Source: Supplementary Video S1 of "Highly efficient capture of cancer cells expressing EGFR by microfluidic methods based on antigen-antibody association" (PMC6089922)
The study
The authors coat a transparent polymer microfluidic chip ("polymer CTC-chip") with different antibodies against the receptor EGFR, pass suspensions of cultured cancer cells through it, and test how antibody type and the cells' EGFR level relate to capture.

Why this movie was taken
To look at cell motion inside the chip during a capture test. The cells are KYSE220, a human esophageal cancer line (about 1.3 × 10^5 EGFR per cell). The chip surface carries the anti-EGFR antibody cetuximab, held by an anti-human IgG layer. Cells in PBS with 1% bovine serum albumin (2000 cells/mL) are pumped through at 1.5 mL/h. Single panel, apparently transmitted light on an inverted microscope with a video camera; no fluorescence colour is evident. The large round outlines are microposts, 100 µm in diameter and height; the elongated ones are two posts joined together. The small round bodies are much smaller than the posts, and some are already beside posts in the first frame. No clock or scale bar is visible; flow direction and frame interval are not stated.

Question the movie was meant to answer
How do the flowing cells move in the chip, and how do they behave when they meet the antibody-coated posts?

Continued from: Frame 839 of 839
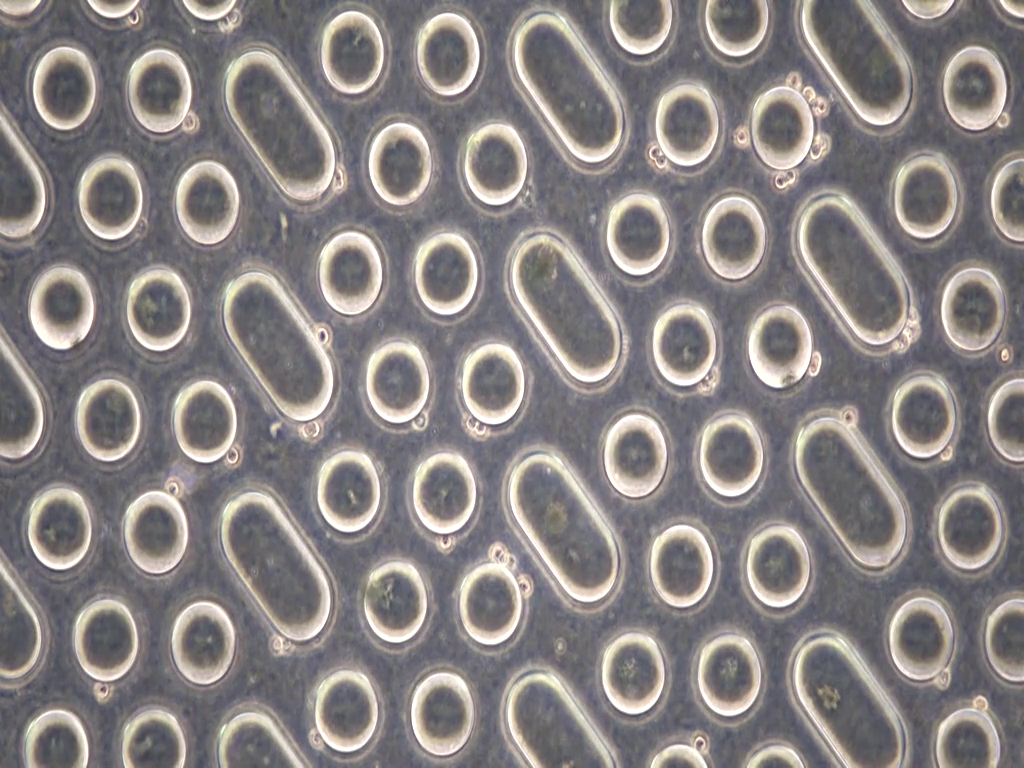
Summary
Suspended KYSE220 cells follow laminar streamlines between posts. Contact with the surface should let their EGFR bind cetuximab, and a cell stops when its bonds balance the drag. Cells and clusters already on posts at frame 1 stay in place and rounded to frame 839, so they are firmly held. Three new cells arrest in view, all on previously bare posts. The first follows a post's surface for about a quarter turn, slows to a creep by about frame 160 and settles by about 180; it then shifts by about a quarter of its diameter at most. The second reaches a facing flank, slides to frame 516, holds, shifts slightly by 570, slips about half a diameter between frames 622 and 640, and is almost still from 693. The third slides at least four cell diameters and all but stops by about frame 818, leaving only some 20 frames to test its hold. Of the nine full-contrast cells that can be followed through the open field, the other six leave: three by frame 65, then one each over frames 303–379, 379–499 and 635–729. Some slow beside posts and speed up again. Smaller or paler bodies also drift through, and other cells graze the edge of the field. No clear detachment of a settled cell is seen.

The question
The movie answers this partly. Free cells wind between posts and slow near surfaces, and most leave the field. Cells that arrest first slide or creep along the post, then stop (frames 107–213, 499–693 and 795–839). Slowing alone does not mean capture: one cell nearly stalls on a post flank at frames 409–421, moves on by 425, and slows and recovers again at 453–481. Once secured, cells generally hold, although the second captive slipped first. The movie cannot show that EGFR–cetuximab bonds cause the arrest, because there is no antibody-free surface, EGFR-poor line or blocked receptor. Nor can it distinguish rolling from sliding or true contact from near passage. Absolute speeds and capture efficiency for the chip are not available from it either.

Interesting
First, one post carries several groups of cells from frame 1, while its neighbours stay bare or nearly so, yet no new cell joins it. Uneven antibody density, local flow or earlier arrival of clumps could explain this. The pattern is clear, its cause is not. Mapping surface antibody with a fluorescent anti-IgG, alongside flow tracers, would test it.

Second, arrest varies: one cell eases to a stop over some 30 frames, one holds and slips repeatedly, and one brakes within about 15 frames. Cells may differ in EGFR number, or posts in antibody density. With three events I am only moderately sure the difference is real. Measuring EGFR on each tracked cell with a non-competing label, and varying cetuximab density, would separate these.

Third, held cells stay rounded, with no clear spreading. Adhesion may be passive receptor tethering without integrin-driven remodelling, though protein-poor buffer and short observation could also explain it. I am fairly sure of the rounding, unsure of the cause. Longer imaging in culture medium, with actin labelling and cooled or fixed cells for comparison, would help.

